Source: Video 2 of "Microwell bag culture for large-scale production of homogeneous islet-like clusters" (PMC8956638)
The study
The authors develop a closed, gas-permeable plastic culture bag whose bottom film is moulded into many small round wells, held flat in a jig with a pressing plate. They test it with human induced pluripotent stem cells (iPSCs) and with pancreatic islet cells made from them (iPICs), as a possible way to prepare cells for treating type I diabetes.

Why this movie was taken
To follow iPICs in a small-scale bag after seeding. The iPICs were differentiated from human iPSC line Ff-I14s04, separated into single cells, frozen, thawed and seeded at about 1,500 cells per well, then kept at 37 °C for 4 days. Wells are 0.50 mm in diameter. Single view of several neighbouring wells; greyscale transmitted light (the paper uses phase contrast for cells in wells), with no fluorescent marker. The red clock gives hours, from 00hr to 91hr; the frame interval is not stated. Scale bar 200 µm.

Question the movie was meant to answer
What do the seeded cells do within each well over about four days, and how do the wells compare with one another?

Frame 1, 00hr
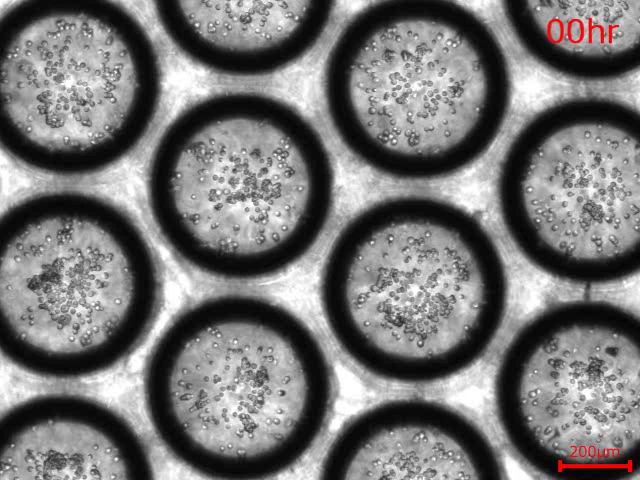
Each well holds a separate population of iPSC-derived pancreatic islet cells, which have been dissociated, frozen and thawed and are now settling onto the well floor. Islet cells are normally social. In other work on cells settled in non-adhesive wells, E-cadherin and the actin cytoskeleton drive isolated cells to aggregate and then compact (PMC6361217, in mammary cell lines). Where the floor offers little adhesion, cells should bind each other rather than spread, while the gas-permeable film supplies oxygen. The movie tests whether thawed cells can still rebuild such tissue, and whether every well does so alike.

At 00hr the cells on the floor are round, roughly 15 µm across and mostly separately outlined, with no spreading or protrusions resolved. They are denser toward the well centre, probably because they rolled down a curved floor. Small clumps are already present, some tight and dark; these could be incompletely separated cells, early adhesion, piled cells or, for the darkest, debris. Wells differ in density and clump position. Only one or two hundred cells can be seen in each well, far fewer than 1,500, so most are probably still suspended above the focal plane, with some hidden over the dark, light-refracting wall. Transmitted light alone cannot show which cells survived thawing or which make insulin.

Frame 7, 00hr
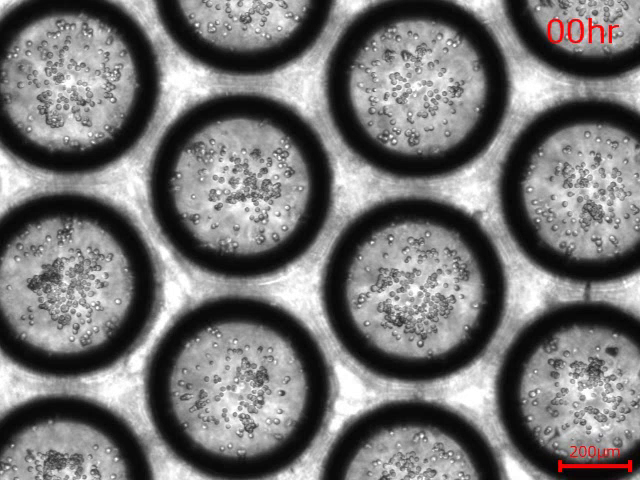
The islet cells show nothing new here: every cell and clump keeps exactly the same place and outline in every well, which is what a single held image would give. The clock still reads 00hr, so no biological time need have passed, and the stillness cannot show that the cells have finished settling, stopped moving or failed to adhere.

The state described at the start therefore stands unchanged. It also leaves the origin of the small clumps open, since growth or tightening could not have been seen. Recently thawed, dissociated cells probably need time to restore surface adhesion proteins and cortical tension before they can draw together, and later gathering could come from their own adhesion and pulling or from sliding down a curved floor.

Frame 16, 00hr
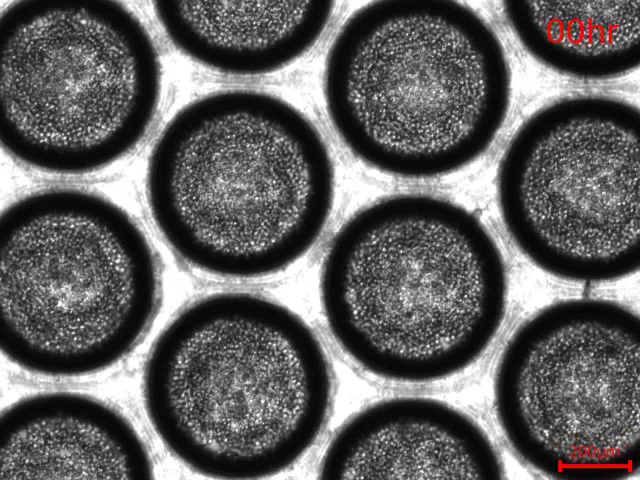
The islet cells have now arrived in bulk: every well has gone from scattered, countable cells to a crowded, grainy carpet reaching the dark wall. This is the first new image, about 15 minutes after the opening one, so division cannot explain it. The likeliest cause is sedimentation, since cells this size should sink through a few millimetres of medium within that time; the few cells seen at the start were probably only the first arrivals.

A 0.50 mm well holds roughly 1,000 close-packed cells of 15 µm in one layer, so about 1,500 would pile more than one deep, which fits the overlapping texture and lost cell outlines. A change of focus or lighting may add to the grain. The wells now look much more alike, suggesting fairly even seeding, and most of the early clumps can no longer be traced. Crowding puts neighbours within reach for adhesion, but no collective contraction is visible yet.

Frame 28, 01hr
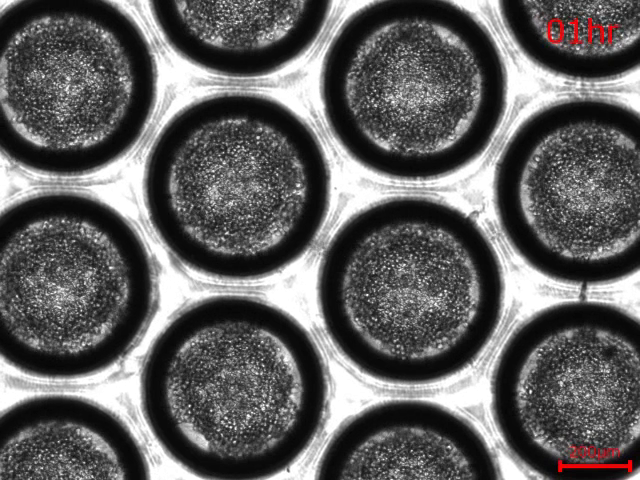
The islet cells have begun to draw together: within roughly an hour, the carpet in most wells has started to withdraw from the wall. Clear crescents now open along its edge, appearing first as small gaps and then widening, while the interior becomes more finely packed. Sliding down a curved floor could contribute, but loose cells should leave a fairly even margin. Here the edge comes away in patches, with some stretches still reaching the wall, which better fits neighbours that are already holding one another and moving as a weak sheet.

Early cadherin contacts, with actomyosin tension beginning to act across them, are the probable cause; neither is visible here. In mammary cell lines, blocking E-cadherin stops spheroid formation and disrupting actin impairs it (PMC6361217). If the same holds here, many thawed cells recovered enough surface adhesion within about an hour. Wells are not in step: some have gaps around much of the rim, others only slight ones. Individual cells still look grainy and rounded, so this is early gathering rather than a compact spheroid.

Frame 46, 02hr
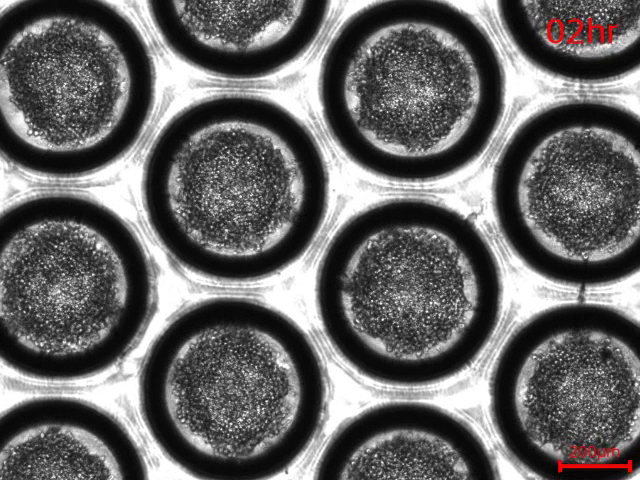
The islet cells now behave as a cohesive tissue: in nearly every well the separate edge gaps have joined into a wider clear margin, and the sheet has pulled inward. Over about an hour and a half the mean sheet width falls from roughly 340 to 315 µm, about an eighth of its area, and slightly more in the clearest wells. Cell loss or division is unlikely to explain so general a change in that time. More probably the cells are stacking and packing closer, which fits the darker, thicker-looking rim.

Retraction is gradual and uneven, leaving a scalloped outline. In one central well, a short dark strand still joins the sheet to the wall while the edge on both sides has drawn back. Such a tether suggests local adhesion or snagging resisting tension, and strengthens the case for active pulling, probably by actomyosin through cell-cell contacts, over simple sliding. Wells share the same course but differ in extent; some still touch the wall. Grainy, rounded cells remain distinguishable, so compaction is incomplete.

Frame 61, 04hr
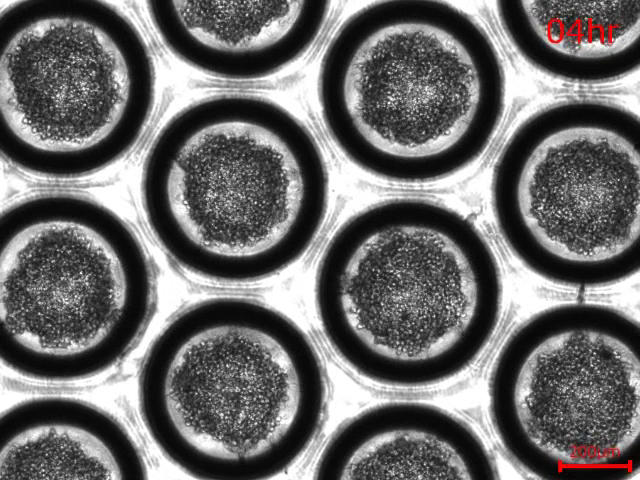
The islet cell sheets keep contracting at about the same pace as before: mean width falls from roughly 315 to 298 µm in about an hour and a quarter, or some 14 µm per hour, and the well with the clearest margin goes from about 313 to 289 µm. So the easy slack is not yet used up, and cells are probably still both closing gaps and stacking upward.

In that same well, the retreating edge leaves a dark, cone-shaped strand anchored to the wall. It persists for much of the interval while the margin on both sides withdraws, so the cells probably hold one another firmly enough to transmit pulling force to a local attachment. A similar short strand shows at the base of a neighbouring well.

Outlines remain bumpy, even angular, and rounded cells still stud the rim, so tissue surface tension has not yet smoothed the aggregates. Nearly all wells follow this course, though some sheets remain wider and still touch the wall.

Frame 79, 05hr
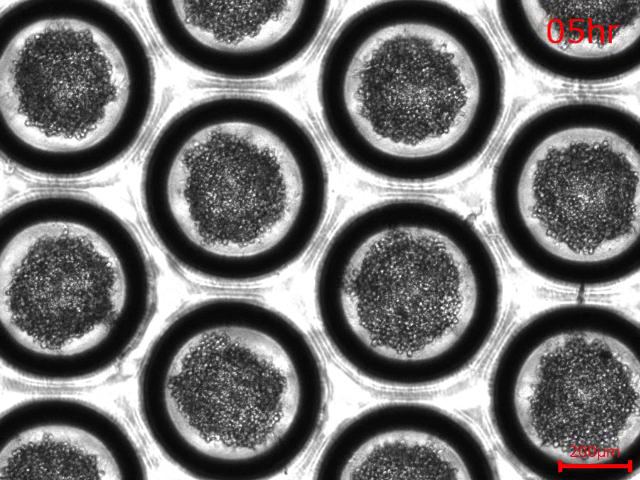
The islet cell sheets are letting go of their last wall attachments and continuing to contract. In the well with the prominent tether, the strand parts from the wall early in the interval, leaving a blunt corner that is gradually drawn into the sheet's outline. That is how a cohesive, tensed tissue should behave: the attachment gives way before the cell-cell bonds do, and the freed cells are pulled back in. The strand at the base of the neighbouring well also disappears. That sheet still reaches the wall on one side while a broad gap opens on the opposite side, so residual anchorage or snagging is probably making its contraction lopsided.

Overall narrowing is modest, from roughly 295 to 280 µm in the formerly tethered well and somewhat more in a neighbouring well. Releasing the tether therefore caused no large collapse, suggesting that slow cell rearrangement, more than wall anchorage, now limits compaction. Rounded cells still stud every rim, so surface cells have not yet flattened into a smooth boundary.

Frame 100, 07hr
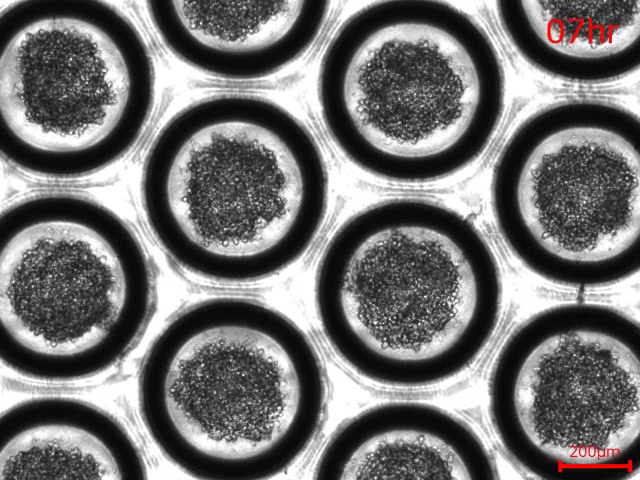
The islet cell aggregates are still contracting, more slowly than in the first hours, while each changes shape in its own way. Mean width falls from roughly 282 to 270 µm in about an hour and three quarters, near 7 µm per hour, so cells are probably now trading neighbours and stacking rather than closing open gaps. The clearest reshaping is in an angular, lopsided aggregate whose projecting shoulder is drawn in, so that its height falls by about 50 µm while its width changes much less, with one blunt point still near the wall. This fits rearrangement as the slow step, with cortical tension and cell-cell adhesion probably driving it.

The aggregates as a group do not become rounder. Some rims become more notched and some outlines squarer, suggesting that clusters pull inward locally before tension evens out across the tissue. In one well a hazy patch still reaches toward the wall, so residual anchorage may persist there. Round cells still bead every edge, a few of them loosely attached; they could be slow to bind or damaged by thawing, which transmitted light cannot distinguish.

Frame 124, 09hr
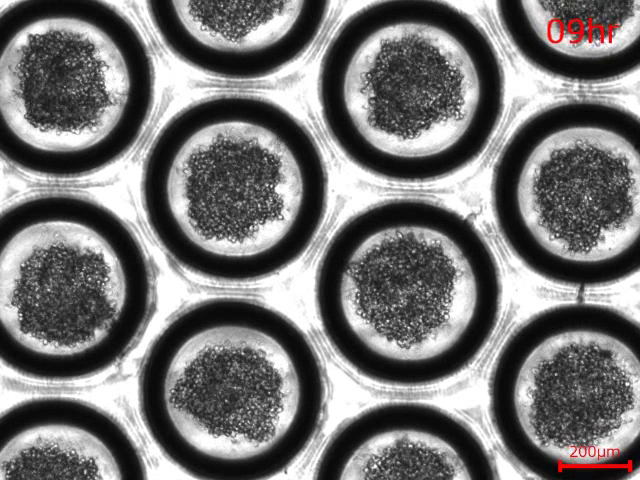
The islet cell aggregates are still contracting, but slowly: all of them narrow by roughly 5 to 16 µm over two hours, one central aggregate the most. Mean width is now about 260 to 280 µm, with longest dimensions near 290 to 320 µm, so the wells remain broadly alike in size. If each holds about 1,500 cells of 15 µm, a fully packed sphere would be only about 170 to 200 µm wide. They are therefore probably still thick discs several cells deep, with much stacking left to do.

Slow contraction is not making them rounder. One lopsided aggregate keeps losing its upper shoulder, but several others become more angular or lobed. One stays pointed toward the wall, and its neighbour squares off while a corner remains by the hazy patch, consistent with residual anchorage. A notch in another persists well clear of the wall, suggesting that local clusters contract faster than tension evens out across the tissue. Round cells still bead every rim.

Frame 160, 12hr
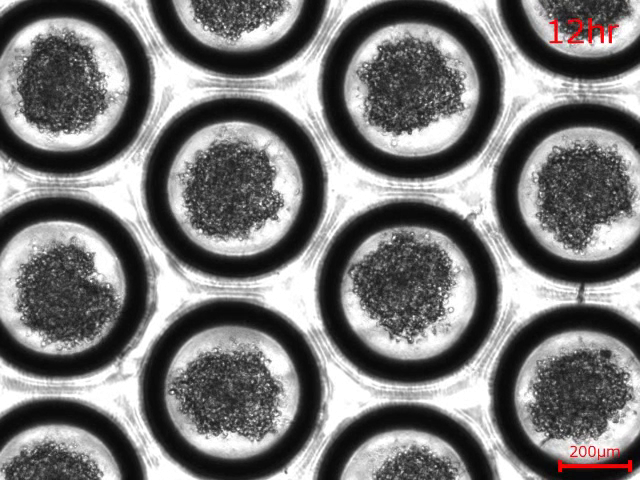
The islet cell aggregates are now remodelling locally, with little overall shrinkage: most change by no more than about 20 µm over three hours, yet their outlines shift a good deal. One squared aggregate loses its corners and becomes oval, as tissue surface tension would predict. Its neighbour does the reverse: a cleft opens in its flank between about 10 and 11 hr and persists, roughly 50 µm deep, leaving a few round cells inside. Another aggregate's notch widens beside a projecting lobe, and a third becomes concave along one edge.

These clefts strengthen the idea of uneven local pulling. Probably groups with stronger cadherin adhesion and actomyosin tension draw in their own neighbours, opening weaker junctions between groups, while residual anchorage may hold some lobes out. Loose round cells sit just outside one receding edge, perhaps poorly adherent or dying cells left behind. A small dark clump comes clear at another rim, but a dark object lay at that same place in the well from the first image, so the retreating tissue has more likely uncovered fixed debris or a film mark than rejected a group of cells.

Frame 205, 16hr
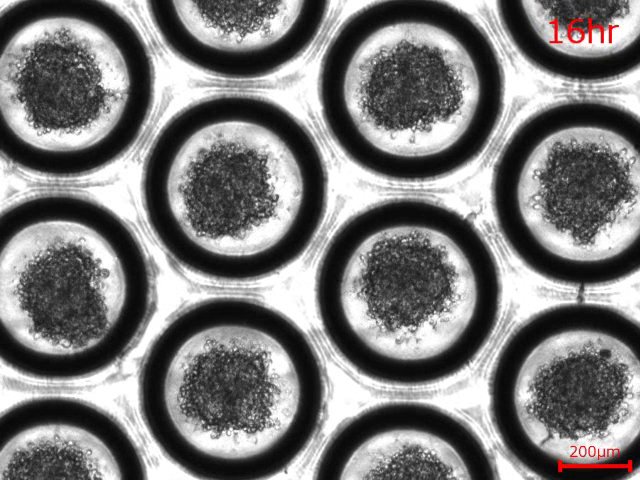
The islet cell aggregates are resolving their clefts and projections while their cores consolidate. In the deeply cleft aggregate the notch opens out and shallows by about 13 hr and the lower lobe is then drawn in, leaving a nearly straight flank with loose cells beside it. A neighbouring lobed aggregate straightens its concave edge too. So clefts are mostly transient: tension does even out across the tissue, but over hours. Pointed ends retract at different times. One aggregate's side point withdraws by about 13 hr and its lower tip mainly after 14 hr, taking its length from roughly 310 to 280 µm.

Interiors become less grainy and slightly darker, probably because cells pack tighter and stack deeper, while rounded cells remain at the rim. Mean width still falls by about 10 µm over the interval. Where edges recede, single cells are left behind, probably weakly adherent or damaged. The dark clump and a short dark strand in one well both hold fixed positions as the tissue moves past them, so they are probably debris or marks on the film, not excluded cells and a tissue tether.

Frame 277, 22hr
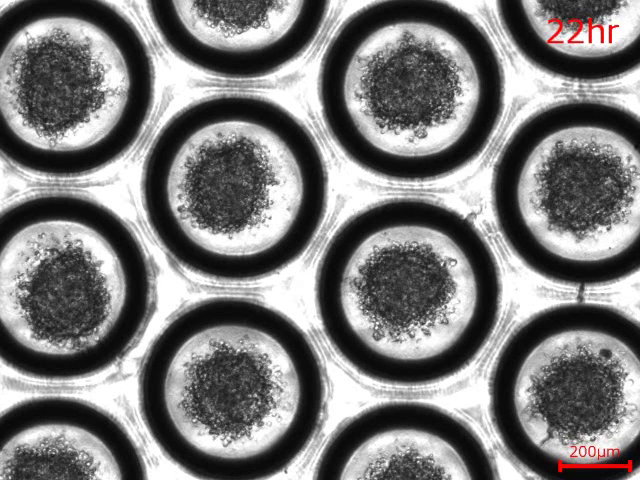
The islet cell aggregates are separating into a compact core and a looser coat of rounded cells, and overall shrinkage is coming to an end: mean width changes by only about 6 µm over six hours. In most wells the dark interior becomes rounder while staying close to 200 µm across, and the fringe grows more open and beaded. The aggregate with the straight flank shows this best: its flank bulges out again, then late in the interval its upper edge recedes, leaving scattered cells behind and shortening the dark interior by about 10 to 20 µm. Another angular aggregate loses its lower point by about 19 to 20 hr.

Tension therefore now seems to be rounding the cores fairly generally, but not every cell joins in. Strongly cohesive cells probably pull together and leave weaker neighbours in the coat, as in sorting by differential adhesion. Coat cells could be thaw-damaged, dying or a less adhesive cell type; transmitted light cannot tell.

Wells still differ: one aggregate keeps its side notch and lengthens slightly, while others are nearly round.

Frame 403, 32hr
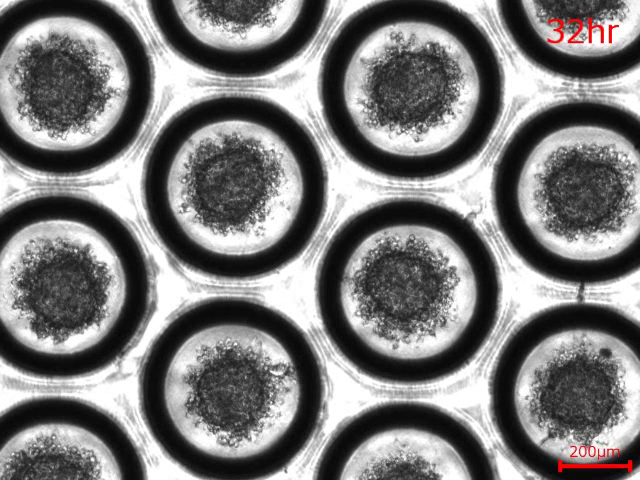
The islet cell aggregates now have clearer boundaries between core and coat. Cores become rounder, most of them close to circular by 32 hr, with smoother, darker margins. They do not shrink: dark interiors stay near 200 µm across and whole aggregates near 260 to 300 µm, so the change lies in how the cells are bound rather than in how tightly the aggregate is drawn in. Core cells are probably now merging their contacts and sharing tension, which would smooth the rim and let more light through the interior, while coat cells keep their own outlines. Transmitted light cannot measure height, so further stacking remains possible.

The coat is mostly retained, not shed. In the well whose upper edge had left scattered cells behind, these form a thicker, more continuous fringe by about 27 to 30 hr, and the long-lived side notch also fills in elsewhere. Many coat cells probably adhere weakly, although damaged or dying cells could also collect there.

One formerly regular aggregate gains a side clump reaching the wall by 23 hr; it persists, then becomes a bright, refractile cluster.

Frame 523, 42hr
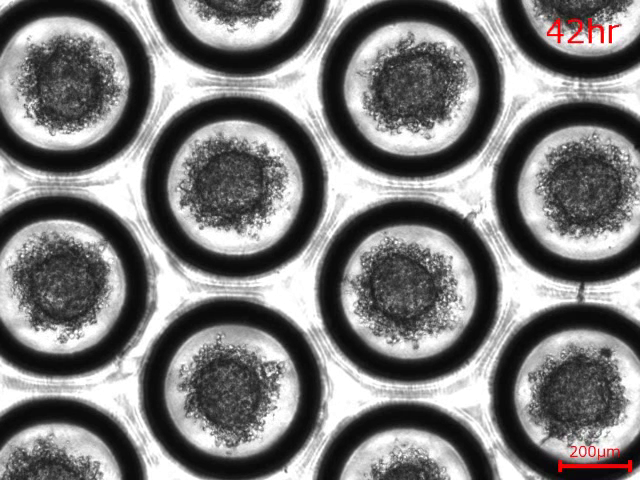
The islet cell aggregates have largely stopped shrinking as wholes and are now refining the split between core and coat. Over ten hours the coats stay roughly 260 to 300 µm across, while the cores remain near 190 to 210 µm with dark, smooth rims that sharpen in several wells, partly because the interiors inside them grow a little paler. That fits a cohesive tissue near a balance between cortical tension and packing, with the coat not being absorbed.

The cores are still remodelling. In one central well the core turns oval and angular around 37 to 40 hr, then becomes somewhat rounder, and others shift slightly within their coats, so the fringe thickens on one side and thins on the other. Coat cells stay rounded and individually outlined, which suggests weak adhesion, though some may be dying.

The refractile side cluster does not disperse: between about 38 and 41 hr it gathers into a rounded body with a bright centre and a darker rim, set in the coat. It could be a small cyst or a knot of cells, healthy or dying. Otherwise the wells look closely alike.

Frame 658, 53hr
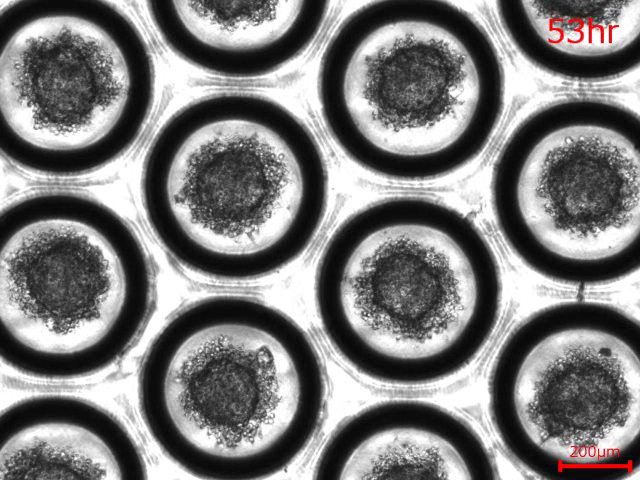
The islet aggregates are holding size while cores and coats keep moving against each other. Cores remain roughly 190 to 210 µm across, so the balance between tension and packing seems to persist, but it is dynamic, and several cores lose the near-circular outline they had gained. In one well a strand reaching toward the wall is drawn in by about 48 hr, and by 53 hr the core lies close to one side of its coat, leaving little fringe there. Coat cells still look round and separately outlined, with no clear incorporation into the core, which fits weak adhesion or declining viability; transmitted light cannot decide.

Local structures also diverge. In a lower well, the rounded, bright-centred body that formed from the side cluster becomes a distinct oval about 50 µm long and moves outward to the edge of the coat. It could be a fluid-filled cyst or a blister of dying cells. A small dark clump appears at the rim of a central aggregate by about 44 hr and persists through the interval; unlike the fixed dark mark in another well, it was not there before.

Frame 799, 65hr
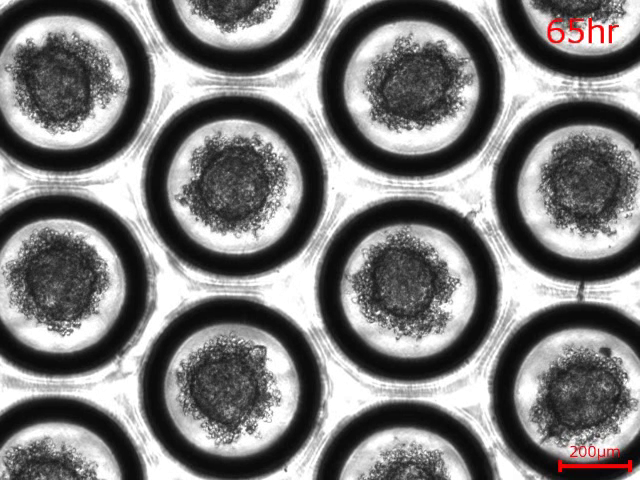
The islet cores are holding their size but still changing shape, while their coats are becoming raggeder. Cores stay roughly 190 to 210 µm in mean width with smooth, dark rims. In one upper well the core draws out into an oval by about 55 hr and later tilts, settling against one side of its coat and leaving a tapering tongue of loose cells opposite. Another core also becomes oval, so tension has not produced a fixed sphere. Core cells probably still exchange neighbours or pull as a unit; rotation of an uneven aggregate could look similar. Late in the interval the core interiors begin to darken in nearly every well.

Coat cells gather into small clumps separated by notches, without visibly joining the cores. Weak mutual adhesion could cause this, as could dying cells collecting debris.

The oval body in the lower well loses its bright centre and becomes box-like after about 62 hr, but stays roughly 40 µm across with a sharp rim. It has therefore not expanded as a growing cyst would, nor clearly collapsed. Otherwise the wells stay closely alike.

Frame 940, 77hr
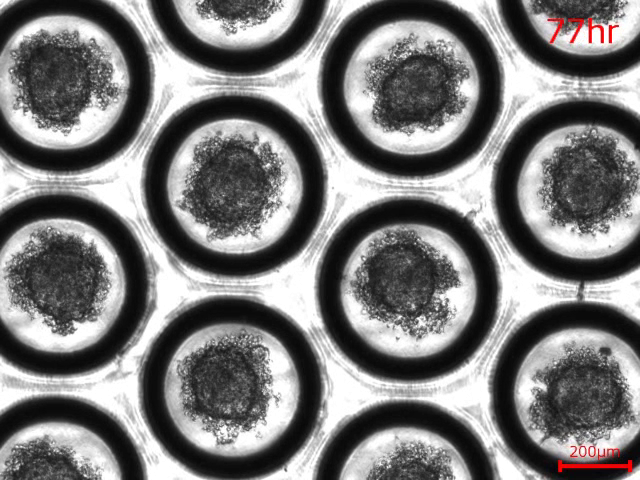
The islet cores keep pulling and shifting inside their coats, and the coats are now splitting as well as fraying. In one central well, a notch in the coat deepens from about 67 hr until, by about 75 hr, a gap reaches the smooth dark rim of the core, with loose cells left as separate tongues on either side. Coat cells therefore probably hold one another too weakly to close gaps when the core moves or neighbouring clumps draw together. A smaller cleft opens in the coat of the well with the dark mark.

Cores change shape without shrinking further. One turns angular around 73 to 75 hr, and the tilted oval core presses against one side of its coat. In a lower well the dark interior broadens from roughly 185 to 200 µm; flattening, rotation or some coat cells joining could explain that, so incorporation remains possible but unproven.

Core interiors also darken in every well, while the clear margin around them keeps its brightness. Further stacking, denser packing or a change inside the cells, including decline at the centre, could each do this. The rimmed body in the lower well's coat persists.

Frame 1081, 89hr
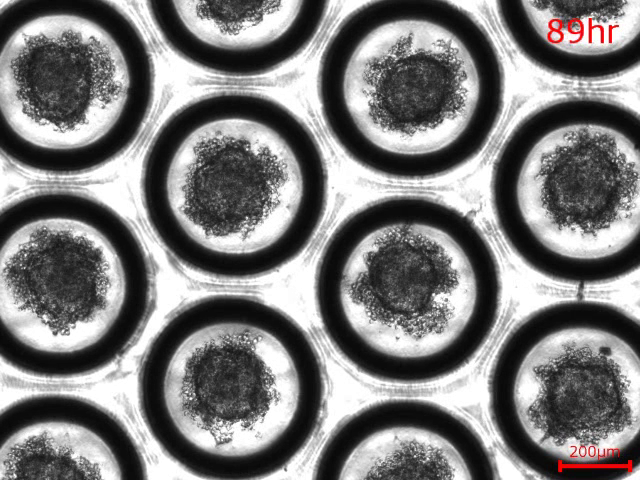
The islet cores remain cohesive and keep shifting, and that movement is redistributing their coats rather than absorbing them. In the central well with the split coat, the core edges toward the upper wall. From about 83 to 85 hr the coat on its far flank also becomes indented, while loose cells bulge out below; the older gap narrows near 81 to 83 hr, then reopens. Coat cells therefore can rejoin briefly but probably adhere too weakly to hold. In the lower well the rimmed body in the coat can no longer be made out after about 80 hr, leaving only loose cells there.

Shape changes run both ways. The tilted oval core becomes rounder as a tongue of coat separates above it, whereas the core beside the dark mark squares off and its small cleft spreads into a concave flank. Local contraction and cell rearrangement probably both contribute, though rotation could mimic either.

Cores still average about 200 µm, so size looks like a maintained balance with similar tissue in every well. Their interiors continue to darken throughout, which may mean thicker, denser tissue or declining cells; coat viability is also unknown.

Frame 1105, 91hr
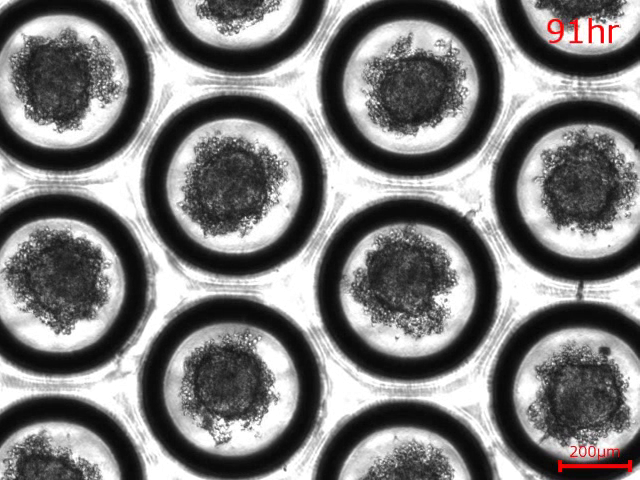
The islet cores are still shifting inside their loose coats, with no net compaction. In the central well with the split coat, the core moves back from the upper wall and becomes more angular, bulging toward the gap. Coat cells now form a thicker cap above it, and the gap narrows without sealing, probably more because the core advances than because the coat heals. The core beside the dark mark keeps a straight upper rim and fairly square corners while its concave flank partly fills, so cohesion has not rounded every core.

Over about four days, this movie shows settled cells cohering within hours, then forming one aggregate per well, with cores averaging about 200 µm that stay compact but mobile. Wells are similar in size and differ mainly in core shape and coat splits. Core interiors have darkened in every well since about 54 hr, for reasons transmitted light cannot separate. Weakly adherent cells probably make up the coat; their viability, and whether any cells make insulin, remain untested here.

